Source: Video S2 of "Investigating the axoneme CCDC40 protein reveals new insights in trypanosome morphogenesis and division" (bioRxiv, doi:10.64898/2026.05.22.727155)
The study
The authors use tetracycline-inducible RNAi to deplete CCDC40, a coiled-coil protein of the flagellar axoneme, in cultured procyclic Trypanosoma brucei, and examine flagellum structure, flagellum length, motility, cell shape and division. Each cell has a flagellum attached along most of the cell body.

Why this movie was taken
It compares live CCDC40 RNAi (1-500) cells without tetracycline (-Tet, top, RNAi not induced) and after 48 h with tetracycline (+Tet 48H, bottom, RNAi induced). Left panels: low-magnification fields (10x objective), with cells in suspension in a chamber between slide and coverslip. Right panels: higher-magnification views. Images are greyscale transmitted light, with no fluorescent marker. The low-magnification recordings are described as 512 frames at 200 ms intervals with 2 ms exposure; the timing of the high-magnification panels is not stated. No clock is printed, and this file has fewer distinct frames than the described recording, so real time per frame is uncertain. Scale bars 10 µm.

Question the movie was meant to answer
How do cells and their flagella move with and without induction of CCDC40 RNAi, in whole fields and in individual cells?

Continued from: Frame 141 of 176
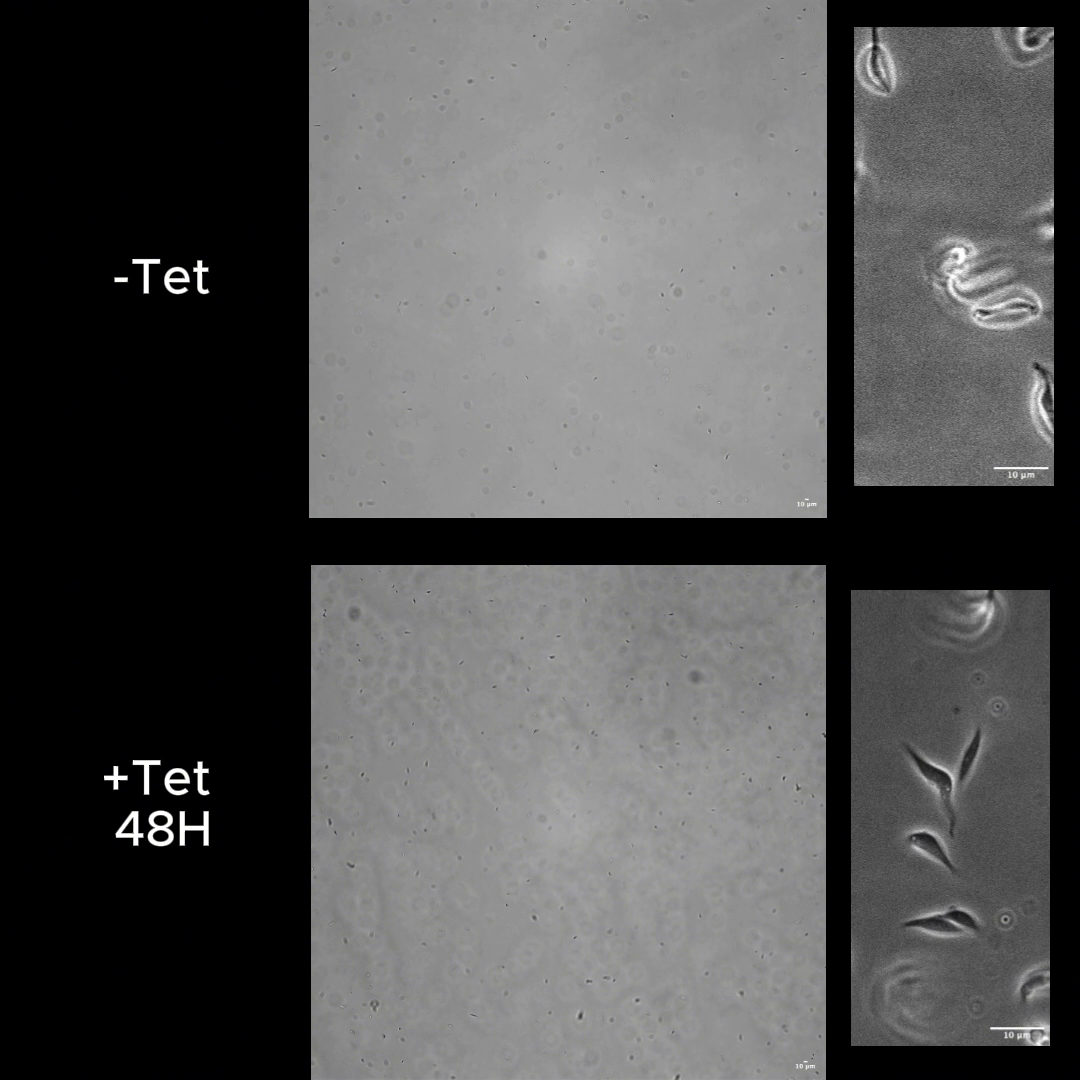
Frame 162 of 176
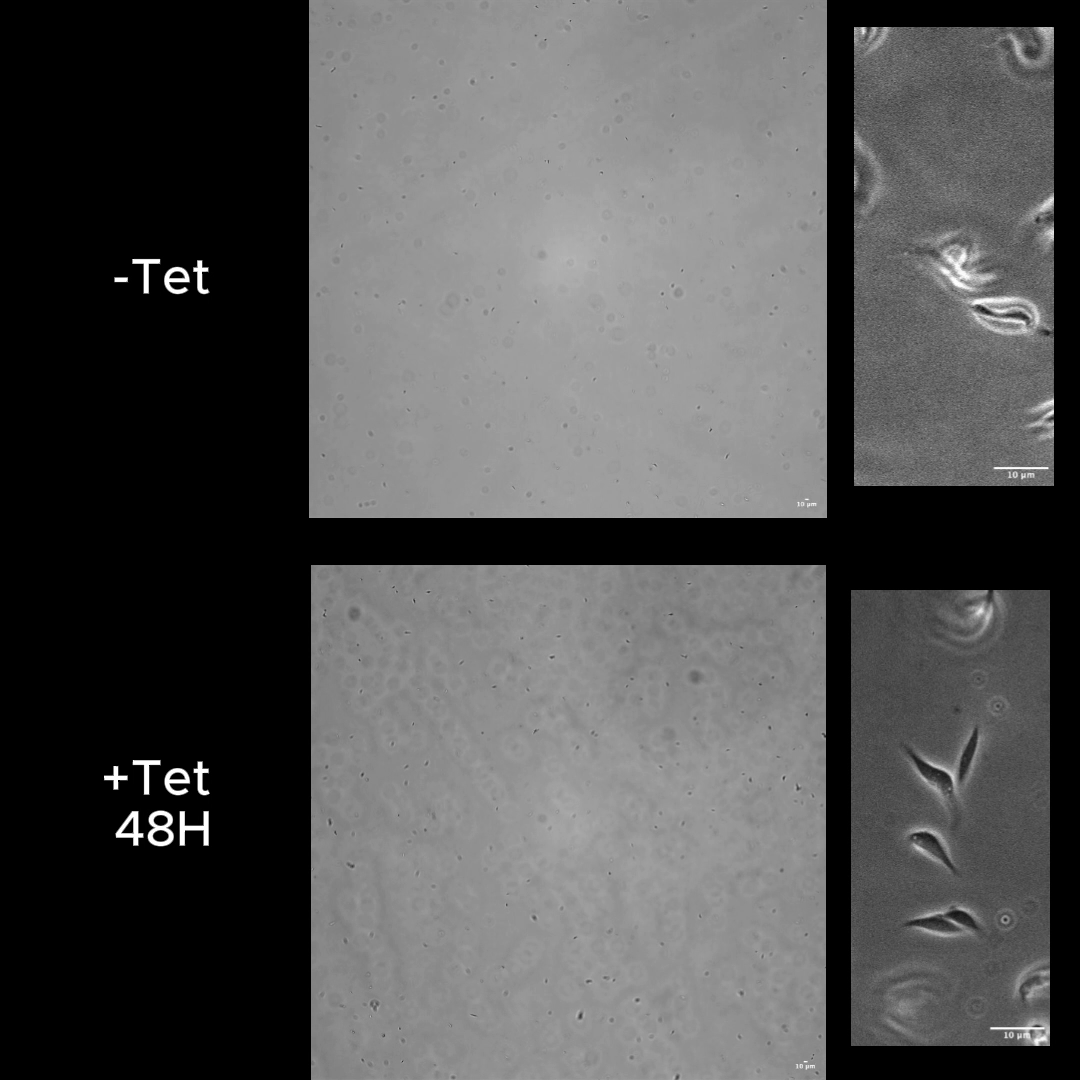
The tracked uninduced cell completes its run, carried almost out of view by the beating axoneme in its leading, probable anterior end. Its rear shortens and tilts as it goes, finishing about 8 µm farther along the same path. This sustained tip-first travel strengthens the case for propulsion over drift.

The central cell's slender end reappears from the opposite side of its body to its blurred neighbour. It hooks, straightens outward, bends down and then shows only a short dark tip, while the body holds its place. This fits my earlier suggestion that the anterior had tilted out of focus, and shows strong bending without travel. The neighbour puts out a faint thread, possibly a flagellar end, and the lower-edge cell dissolves into streaks as it defocuses or leaves.

After CCDC40 RNAi, the kinked cell's lower tail fades, probably bending out of the focal plane again, and the lower blurred pattern reshapes. The flat cells stay put and the overlapping bodies remain together, though adhesion is still possible. In the wide fields, focused uninduced cells shift by a median of about 2.1 µm and induced cells by about 0.3 µm; a few induced cells move several micrometres.

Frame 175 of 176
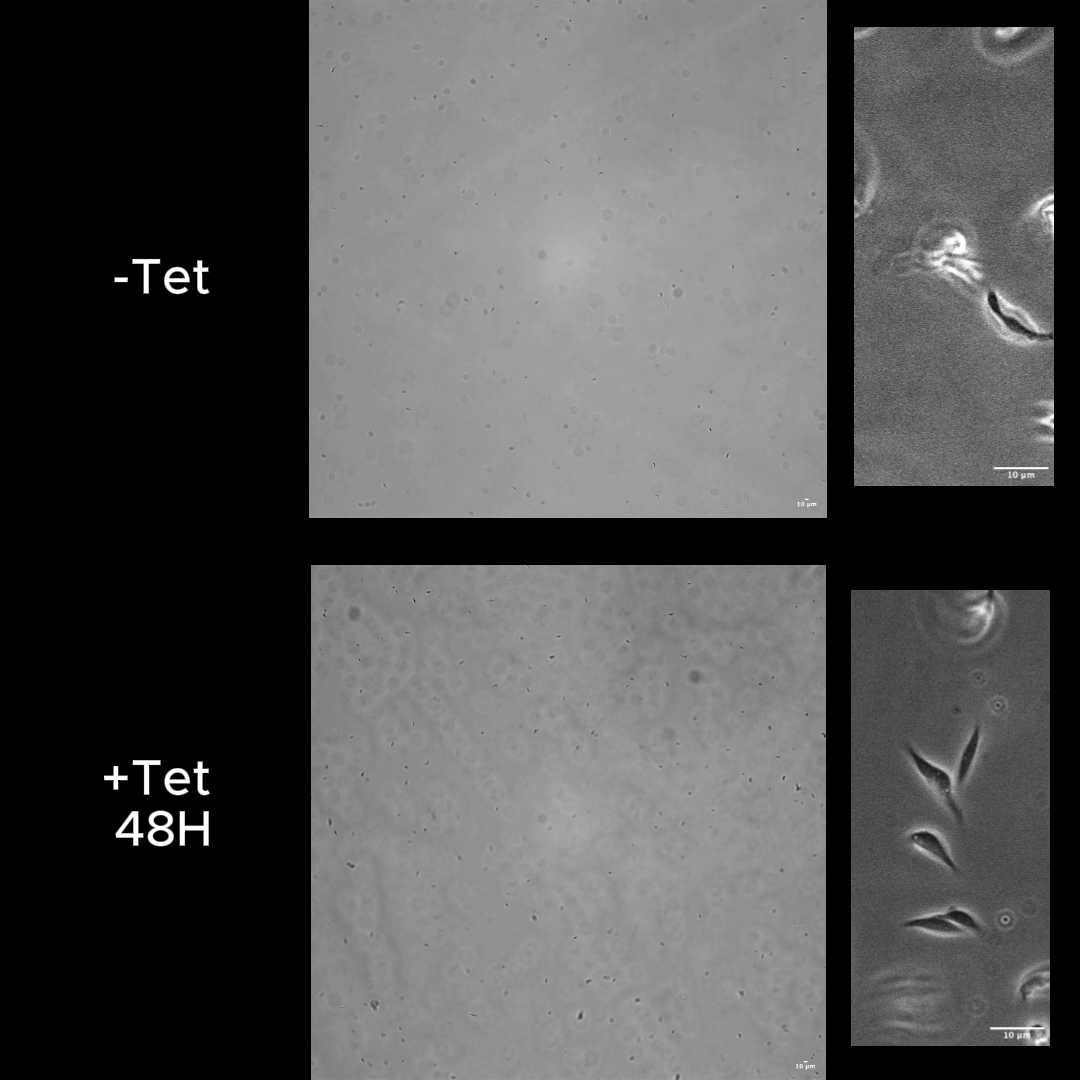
The central uninduced cell keeps bending and turning, as expected when an active axoneme twists its attached body. Over two distinct steps it swings from nearly crosswise to oblique, then straightens into a dark, well-focused spindle whose slender, probably anterior end again reaches the edge of view. Its rear shifts about 4-5 µm but the body centre only about 2 µm, so this is mainly rotation and refocusing. Its neighbour's faint thread fades, then several wavy threads appear, possibly flagellar bends out of focus. The tracked swimmer can no longer be followed reliably.

After CCDC40 RNAi, the kinked cell's faded tail returns as a sharp dark point, supporting bending out of focus rather than loss, and the lower blurred pattern changes from arcs to parallel streaks. The flat cells do not travel and the overlapping bodies never separate. The wide fields agree: since the start, uninduced cells that could be followed throughout have moved a median of 12 µm in varied directions, against about 1 µm for induced cells. Two induced cells, however, have travelled about 27 and 36 µm while turning. Most depleted cells therefore seem to keep only residual, poorly propulsive beating, though adhesion and unequal timing remain possible.

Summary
Trypanosome axonemal dyneins slide microtubules to bend the flagellum, and its attachment passes those bends to the body. The file holds only about 40 distinct images, each repeated, so times are frame numbers and beat rate and wave direction are unreadable. The uninduced cells bend, roll and tilt throughout. One swims almost from the start with its slender, probably anterior end leading, throwing opposite curves along it (frame 29) while its body rocks behind. It covers about 55 µm by frame 121 and about 70 µm before nearly leaving view (frames 149-162). A central cell bends just as strongly but travels little (frames 94-175). After 48 h of CCDC40 RNAi, the flat cells stay in place from frame 1 to 175, although one loses, regains and kinks its tapered tail (frames 42-85). Out-of-focus induced cells keep reshaping without evident travel. In other organisms CCDC40 loss removes inner dynein arms and regulatory-complex proteins, leaving human cilia stiff and flickery [PMC11274998] and Chlamydomonas flagella paralysed [PMC4562644]. The same loss would explain weak or uncoordinated beating here, but no molecule is seen.

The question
The movie answers it fairly clearly: motility is severely reduced, not abolished. In close-up, uninduced cells bend strongly and one makes sustained progress (frames 12, 29, 76, 121), whereas induced cells deform slightly or irregularly and stay put. The wide fields show the same in many more cells. Cells move too little per step to catch the eye, but from frame 1 to 175 the 53 uninduced cells followed throughout moved a median of 12 µm, 64% of them more than 10 µm and without a common direction, so drift is unlikely. The 126 induced cells moved a median of about 1 µm, and only 2% exceeded 10 µm. The fastest swimmers are probably undercounted because they were lost from tracking. Adhesion could add to the difference: small particles beside the flat induced cells hardly jitter, so that focal plane is probably at the glass. Unknown timing prevents speeds or waveforms.

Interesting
1. Two induced cells in the wide field travel about 27 and 36 µm while turning (frames 1-175), among neighbours that hold still. They may have escaped full depletion, or CCDC40 loss may be uneven at 48 h. The travel is clear, the cause is not. Imaging motility and tagged CCDC40 in the same cells would tell.

2. A slender induced cell slowly pivots by about 12°: its upper tip moves about 2 µm while its lower end stays beside the kinked neighbour (mainly frames 51-154). Late trypanosome daughters stay joined at their extreme posterior ends [PMC1579245], but here the lower end lies beside the neighbour's mid-body, which fits poorly. One cell stuck to glass is as likely. The pivot is fairly certain, the link is not. Membrane and flagellum labelling, with long imaging, would tell.

3. Two overlapping induced bodies never separate. In other paralysed procyclic mutants daughters fail to part, and mechanical agitation rescues them [PMC1579245]. These may instead be chance neighbours, and confidence is low. Nuclear and kinetoplast counts, and gentle agitation of such pairs, would help.

4. Uninduced cells bend strongly with or without travelling (tracked and central cells). Wave reversals, which reorient trypanosomes in other work [PMC9536576], crowding or glass contact could decouple beating from propulsion. The contrast is moderately certain, its cause unknown. High-speed imaging in deep, non-adhesive chambers, in both conditions, would test this and the adhesion problem.

